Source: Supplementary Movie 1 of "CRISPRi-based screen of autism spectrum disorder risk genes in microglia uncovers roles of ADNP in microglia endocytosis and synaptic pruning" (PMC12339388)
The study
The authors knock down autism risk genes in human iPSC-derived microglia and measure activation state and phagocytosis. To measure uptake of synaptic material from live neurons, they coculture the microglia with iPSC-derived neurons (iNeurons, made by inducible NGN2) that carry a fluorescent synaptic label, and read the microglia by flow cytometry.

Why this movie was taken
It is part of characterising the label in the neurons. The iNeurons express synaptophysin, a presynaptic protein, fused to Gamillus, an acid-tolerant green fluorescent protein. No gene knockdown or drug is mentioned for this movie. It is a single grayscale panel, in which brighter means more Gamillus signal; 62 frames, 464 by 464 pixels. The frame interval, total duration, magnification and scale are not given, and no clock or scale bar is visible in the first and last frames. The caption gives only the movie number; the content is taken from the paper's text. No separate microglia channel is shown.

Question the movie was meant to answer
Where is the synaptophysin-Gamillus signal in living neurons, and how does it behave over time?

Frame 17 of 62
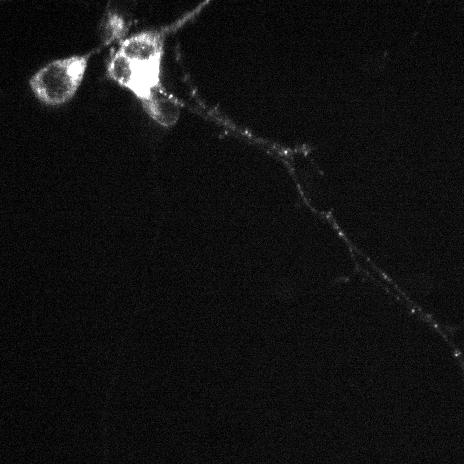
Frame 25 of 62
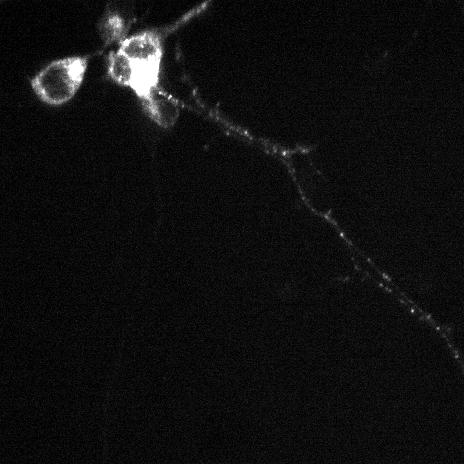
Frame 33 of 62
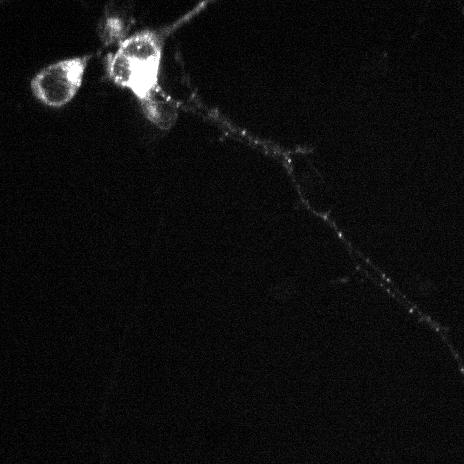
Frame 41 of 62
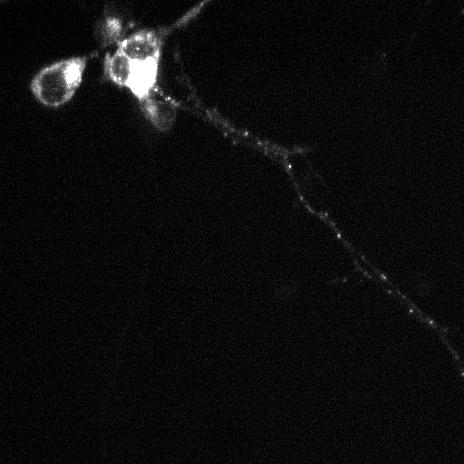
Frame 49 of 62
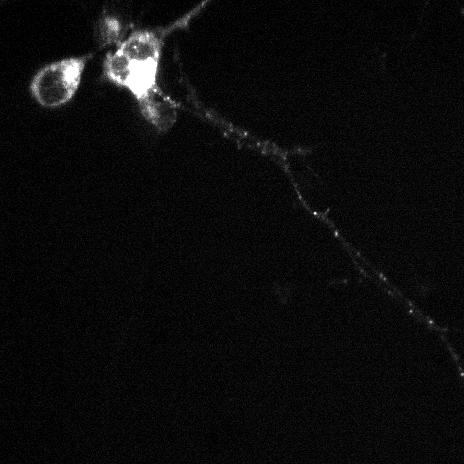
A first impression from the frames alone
The spur base may be a repeated stopping place for different synaptophysin carriers. Seen: an outward-running faint punctum stops at this bend around frames 14-17. A bright punctum is there around frames 30-32. The fork organelle then runs out, slows nearby by frame 49, and settles at the bend from about frame 56 to the end. The spur becomes hard to see as it settles. Earlier notes treat these as separate stops, but together they suggest a site property. Inference: the spur base may hold microtubule ends, an actin patch or a nascent presynaptic capture site. Geometry at the bend or chance are alternatives, with only about three visits. Established: vesicle precursors can pause at microtubule ends and be captured at presynaptic actin or scaffold sites.

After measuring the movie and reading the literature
Synaptic cargo gathers at a neurite-spur base
In one branch of one human neuron, two of three followable packets of a synaptic protein came to rest at the foot of a small side spur where similar material already sat, while the third seems to have passed by, and other spots on the branch held material just as well.

Neurons ship synaptic vesicle proteins along their neurites in carriers that run, pause and restart. The first reader proposed that the base of a small spur is a repeated stopping place, from three visits. The evidence that could decide this, many spurs compared with plain shaft and labels for microtubule ends, actin or presynaptic scaffold, is not available: there is one spur and one channel.

After drift correction and retracing of the neurite in each frame, two of three followable outward carriers end at the spur base. A stationary synaptophysin spot was already there in frame 1 and stays for most of the movie, though it fades around frames 39-52. A faint carrier runs out in frames 12-15 and merges with it by frame 16. The large fork carrier advances in steps, resting 10 px short, then 4 px short, and finally at the resident's position from frame 56 to the end. Its glare overlies the spur, which can explain why the spur fades. The bright spot in frames 30-32 follows two faint spots already present and is not a shown arrival.

Several measurements go against a special site. The third carrier probably passed without stopping: the spot beyond the spur in frame 24 is far brighter than that place is in any other frame, although a weaker inward-moving source cannot be excluded. Other places on the neurite hold puncta equally well, one with no visible spur. Random stops give such a coincidence about one time in five. Signal at the site rises 18% after the first arrival, only about one standard deviation of its usual change, so retention of that carrier is unproven. The spur tip brightens after this arrival, but also twice without one.

The best reading is an ordinary retention site in this neurite, where some carriers rest and others pass. What holds material there is untested. The two other movies are dense cocultures and could not test it.

The source paper uses the movie only to say that somatic puncta travel down neurites; Figs 2-4 and Supplemental Figs 2-4 show no transport analysis. Shared pause sites are known in cultured axons, a paused cluster at a worm branch point feeds its branch, and positions where some precursors pause and others pass are described. What remains new is one example at a short spur on a human neuron, resting on two events.

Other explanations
(a) Chance coincidence of two stops with a stationary spot: about 20%. For: n = 2 and the 21% simulation. Against: the resident occupies the same place for most of the movie.
(b) Bend geometry, local widening or focus as the sole cause: about 13%. For: the large carrier slows in the bend 10 px before the spur; the fixed punctum also brightens in frames 14-16, so focus or brightness varies. Against: the resident keeps a narrow position at the spur base.
(c) A spur-specific capture mechanism (actin patch, branch microtubule ends): about 5%. For: the spur tip is bright for five frames after arrival A. Against: tip brightening also occurs without arrivals, the -53.5 px site has no visible spur, and 1 of 3 carriers probably passed.
(d) Artefact of drift or display: about 2%. Against: positions hold after local registration and retracing.

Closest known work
Nearest: PMC3103415 (passages read). In cultured axons, synaptic vesicle protein transport vesicles pause for about 107 s on average and share pause sites with active-zone vesicles; multiple active-zone vesicles pause at the same site sequentially and simultaneously; it cites Sabo 2006 for vesicles preferring to pause at sites of later synapse formation. Same: repeated stopping at shared sites. Differs: many vesicles, two labels, no spur; it finds no significant rise in STV pausing when another STV is already there, which weakens the idea that the resident itself catches carriers.
PMC11234195 (passages read): at the C. elegans PLM branch point about 40% of anterograde vesicle precursors pause, and a paused cluster there feeds the branch, the distal process and the soma. Same: a cluster at a side process. Differs: a long mature synaptic branch, worm.
PMC7873188 (passages read): vesicle precursors both pause at and traverse the same positions, taken as microtubule ends; pauses at stalled vesicles are treated as a confounder. Same mix of stopping and passing.
PMC12871302 (passages read): synaptophysin transport in NGN2 iNeurons, with discussion of microtubule plus-end bursts where presynaptic markers accumulate. Differs: flux and genetics, no spurs in the passages read.
PMC13715708 (abstract opening only, not opened): presynaptic filopodia that deform boutons.
Left as new: only that the site is at a short spur on a human iNeuron neurite, n = 1.

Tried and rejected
The three-visit count was rejected: frames 30-32 follow two faint peaks already at the site. A property unique to the spur base was rejected: other sites match it in occupancy or duration. Occupancy as a measure of stopping was set aside because the resident dominates it. Retention of arrival A by photometry was tested and is inconclusive: +18% against a same-lag SD of 15%; my earlier reading that the rise equals the carrier's content is withdrawn. Delivery into the spur was not accepted because the tip also brightens with no arrival. The pass-through was tested: the frame 24 spot is a clear outlier at its place, but a weaker inward-moving source remains possible. Actin, EB3 and Bassoon cannot be tested with one channel. Frame interval and pixel size were not found in the passages read, so no physical speeds are given.

